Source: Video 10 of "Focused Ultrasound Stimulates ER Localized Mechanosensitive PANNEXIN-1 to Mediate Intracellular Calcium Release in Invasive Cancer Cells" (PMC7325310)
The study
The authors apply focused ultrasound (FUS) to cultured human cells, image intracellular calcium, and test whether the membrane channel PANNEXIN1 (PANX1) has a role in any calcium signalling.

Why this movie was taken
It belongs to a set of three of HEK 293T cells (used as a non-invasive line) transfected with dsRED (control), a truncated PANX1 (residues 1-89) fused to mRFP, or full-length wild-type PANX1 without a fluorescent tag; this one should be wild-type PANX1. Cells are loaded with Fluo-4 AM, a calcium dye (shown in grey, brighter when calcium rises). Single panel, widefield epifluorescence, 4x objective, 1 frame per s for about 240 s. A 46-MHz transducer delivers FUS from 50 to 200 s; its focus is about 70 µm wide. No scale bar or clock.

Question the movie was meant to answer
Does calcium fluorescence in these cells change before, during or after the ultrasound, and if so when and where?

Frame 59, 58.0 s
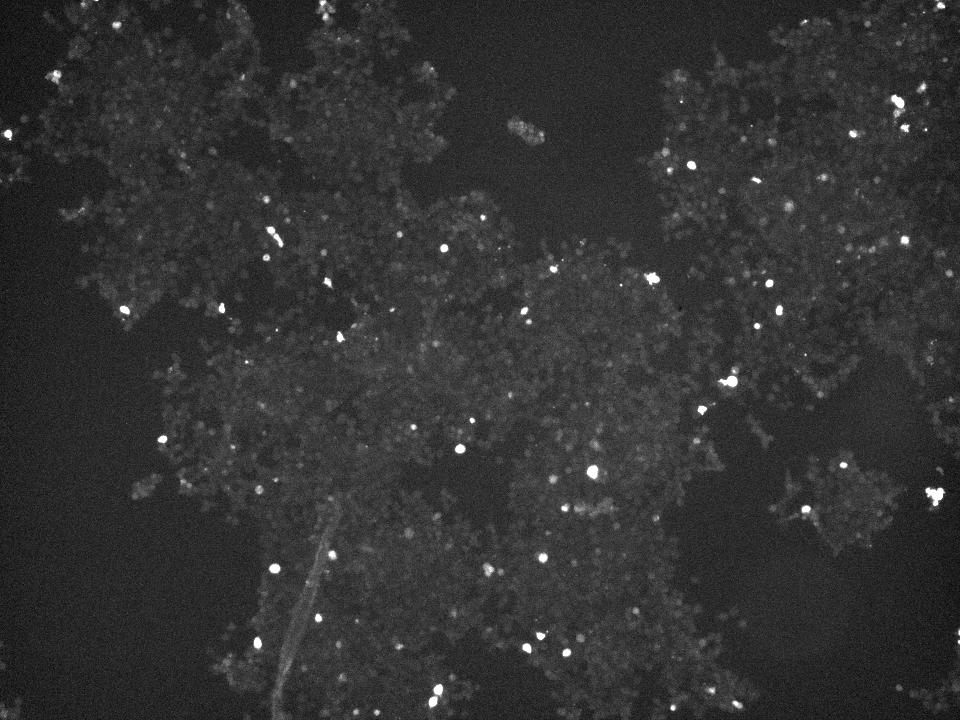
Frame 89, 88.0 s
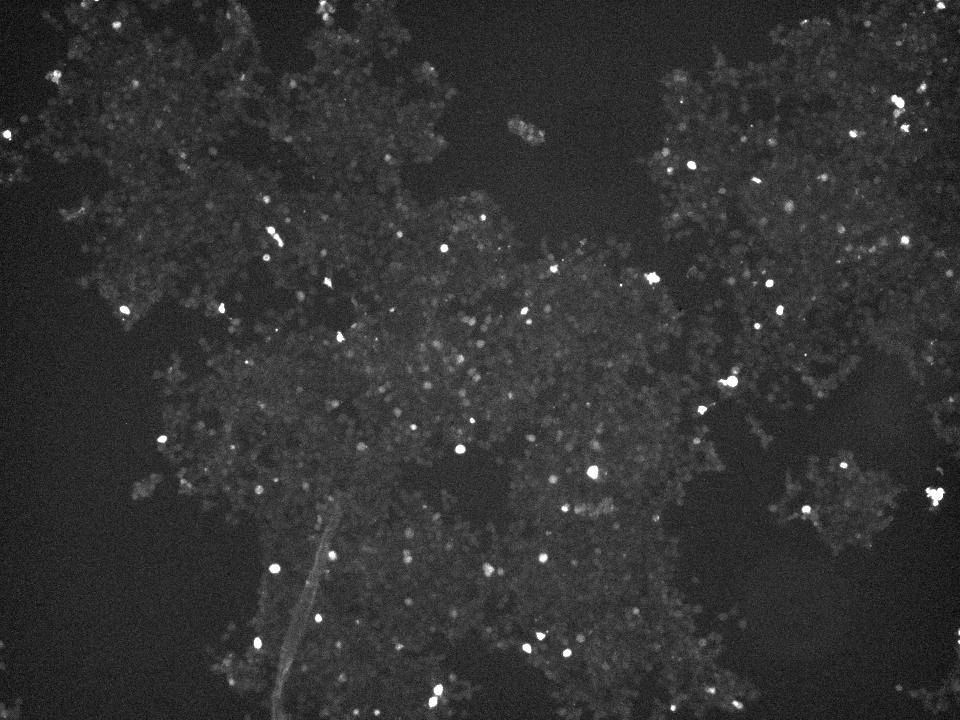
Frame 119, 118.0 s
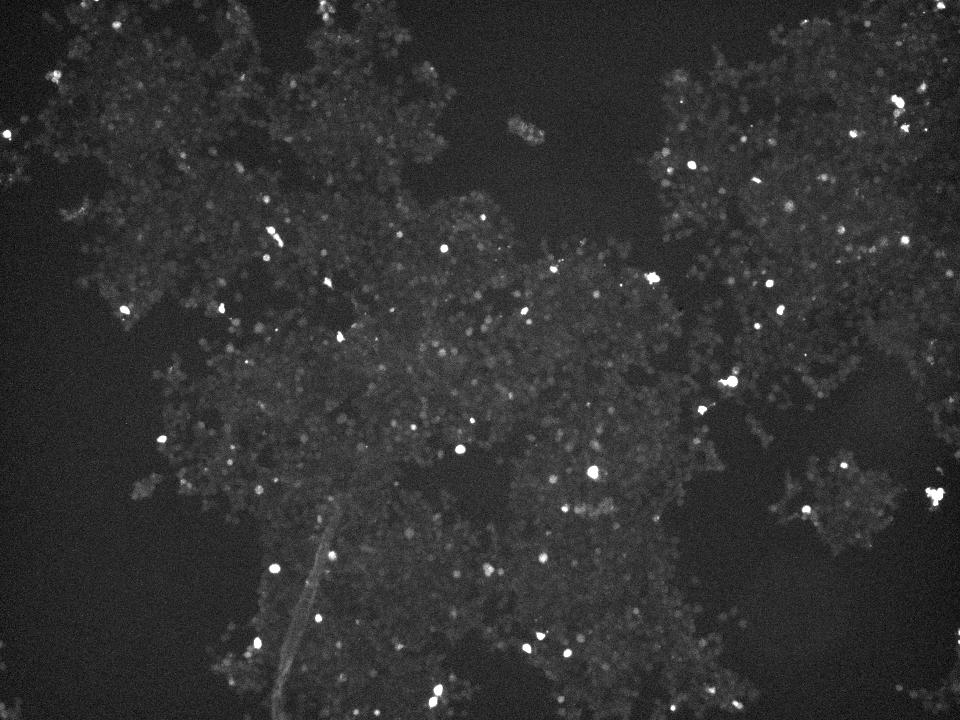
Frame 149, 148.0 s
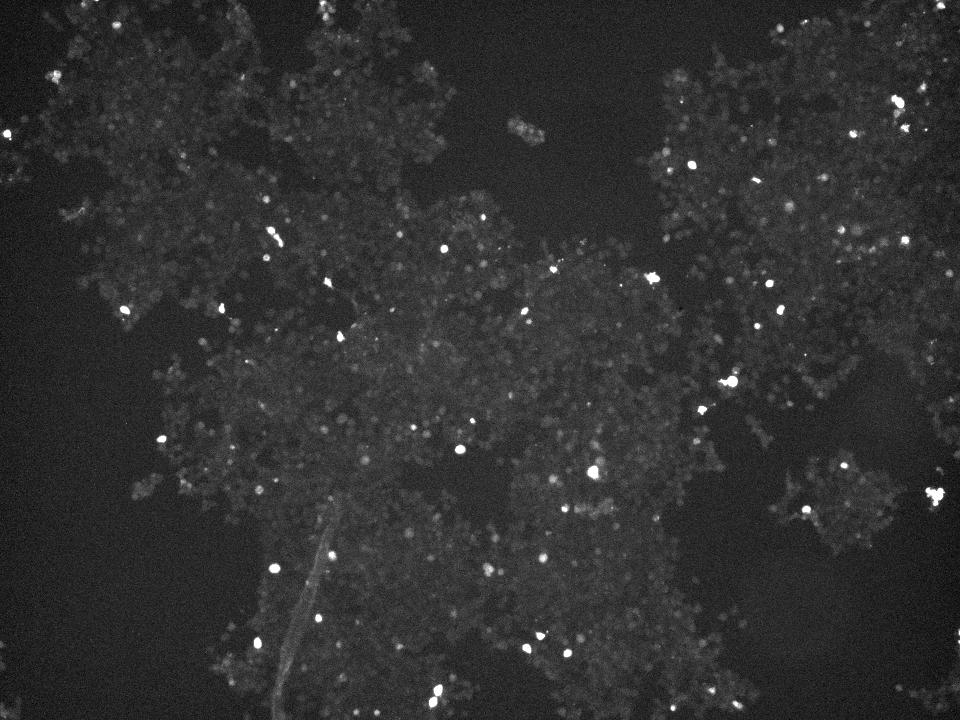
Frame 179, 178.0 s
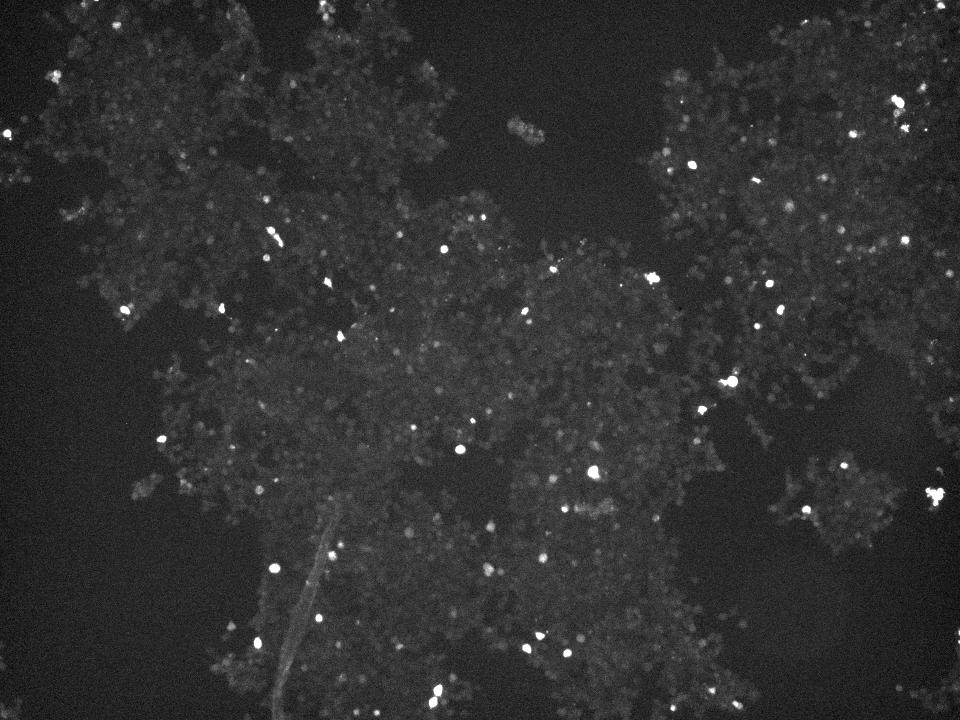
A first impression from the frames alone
Far more responding cells than in the companion movies. The earlier summary counts 154 cells with clear brief rises here between 60 and 200 s, against 15 and 24 in the probable dsRED and truncated-PANX1 movies and 8 in untransfected cells. Here the rises are also ordered in space and time. Inference: full-length PANX1 may confer ultrasound responsiveness on a line that otherwise barely responds. The construct match is only probable, there is one movie per condition, and density and focal position differ.

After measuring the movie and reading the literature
PANX1 cells respond most, as already published
In the dish probably carrying full-length PANX1, 98 of 1236 kidney cells lit up with calcium during ultrasound, most densely near the middle of the field, against 4 of 1197, 18 of 995 and 3 of 1383 in three comparison dishes; this is the paper's own published result, seen here in one dish per condition.

Stated first: these movies cannot test whether PANX1 causes the difference. There is one dish per construct, no expression marker, no blocker in HEK calcium imaging, and the construct is only probable.

The observation itself is right. In the movie that should be full-length PANX1, cells near the middle of the field brighten from about 75 s, some 25 s after ultrasound starts, peak around 100-120 s and fade. With local background removed, 98 of 1236 cells respond, against 4 of 1197 with dsRED, 18 of 995 with truncated PANX1 and 3 of 1383 untransfected; the ranking holds at three thresholds. In equal 42-s windows the count goes from 4 cells before to 67, 63 and 36 during and 22 after. Within 150 um of field centre 19 of 65 respond, and no shuffle in 5000 reproduces the clustering. A sign-flipped control finds almost nothing. The reader's 'ordered in space and time' is half right: clustering is strong, but outward ordering is weak and absent among later onsets.

The interpretation is reasonable and rests mainly on the paper: three replicates with WT above dsRED and raised CBX-sensitive ATP release from WT PANX1-EGFP cells. I put PANX1 as the main cause at about 70%; a misplaced focus in a control dish remains possible.

It is not new. The paper says WT PANX1 makes HEK cells responsive, plots it in Fig. 4D-E and cites these movies. The nearest other paper I opened, PMC5545605, shows focal responses in invasive lines.

One by-product deserves a note. On raw brightness, the stated noise rule gives a band of 'first responses' at 50-70 s: 66 of 995 cells (truncated), 59 of 1236 (WT), 1 of 1197 (dsRED), 3 of 1383 (untransfected). But 283 and 270 of 1000 cell-free points cross in the same window in the first two movies, and 1 each in the others. In these two movies that band therefore mostly follows drifting haze, and local subtraction nearly removes it. Fig. 4D shows a similar band, but whether it has the same origin is inference: its distance range is wider, and my raw truncated-PANX1 data have many later crossings that the figure lacks. The later, central WT response is unrelated to the haze (20 of 98 responders under it, as for 237 of 1236 of all cells). The truncated movie keeps a small central response, 5 of 48 cells.

Deciding test: replicate dishes, scored blind with local background subtraction, recorded focus position and a PANX1 blocker in HEK.

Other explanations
1. Dish differences (density, dye loading, focus placement): about 25%. Tissue covers 0.80-0.90 of the field in all four and baselines are similar, so density alone is unlikely; a misplaced focus in V8 or V2 cannot be excluded, since neither shows a response centre. Untestable here.
2. Spontaneous activity: below 10%. 4 cells cross in 42 s before v 67, 63, 36 during, with central clustering.
3. Drift, refocus or haze as the source of the post-75 s transients: below 5%. 20 of 98 responders lie where haze brightened, as do 237 of 1236 of all cells, so no association; sign-flip control near zero.
4. Floating debris or bubbles: gives square-step traces, mostly 50-75 s, in all HEK movies; does not make smooth 19-s transients.

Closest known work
PMC7325310 (opened; the source): same comparison, same conclusion, with n=3. Nothing in the lead is left as new.
PMC5545605 (opened, keyword passages): focal calcium responses and outward waves of 50-100 um/s in invasive but not weakly invasive cancer lines under 38-MHz FUS; the passages read showed no HEK or PANX1 work. V10 is slower and only weakly ordered.
PMC8058710 (opened, keyword passages): cavitation bubbles on HEK293T, ATP and P2X; different stimulus, tests Piezo1, not PANX1.
PMC8789820 and PMC8017979 (not opened, abstracts only): ultrasound acting on other channels.

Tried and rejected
Duplicated frames, drift, saturation: rejected. Noise: rejected by sign flip and three thresholds. Density alone: disfavoured. A clean travelling wave: not supported beyond weak ordering. Haze causing the late transients: rejected (20 of 98 v 237 of 1236). Raw brightness as a calcium readout: rejected, since cell-free dish crosses too; the cell/cell-free correlation was only 0.09 in V8, so the swing is not identical everywhere. V2's permutation p of 0.0 at 0.25 and 0.4 rests on a test left invalid by fewer than four responders and is ignored. The first detection script returned nothing and was rewritten.

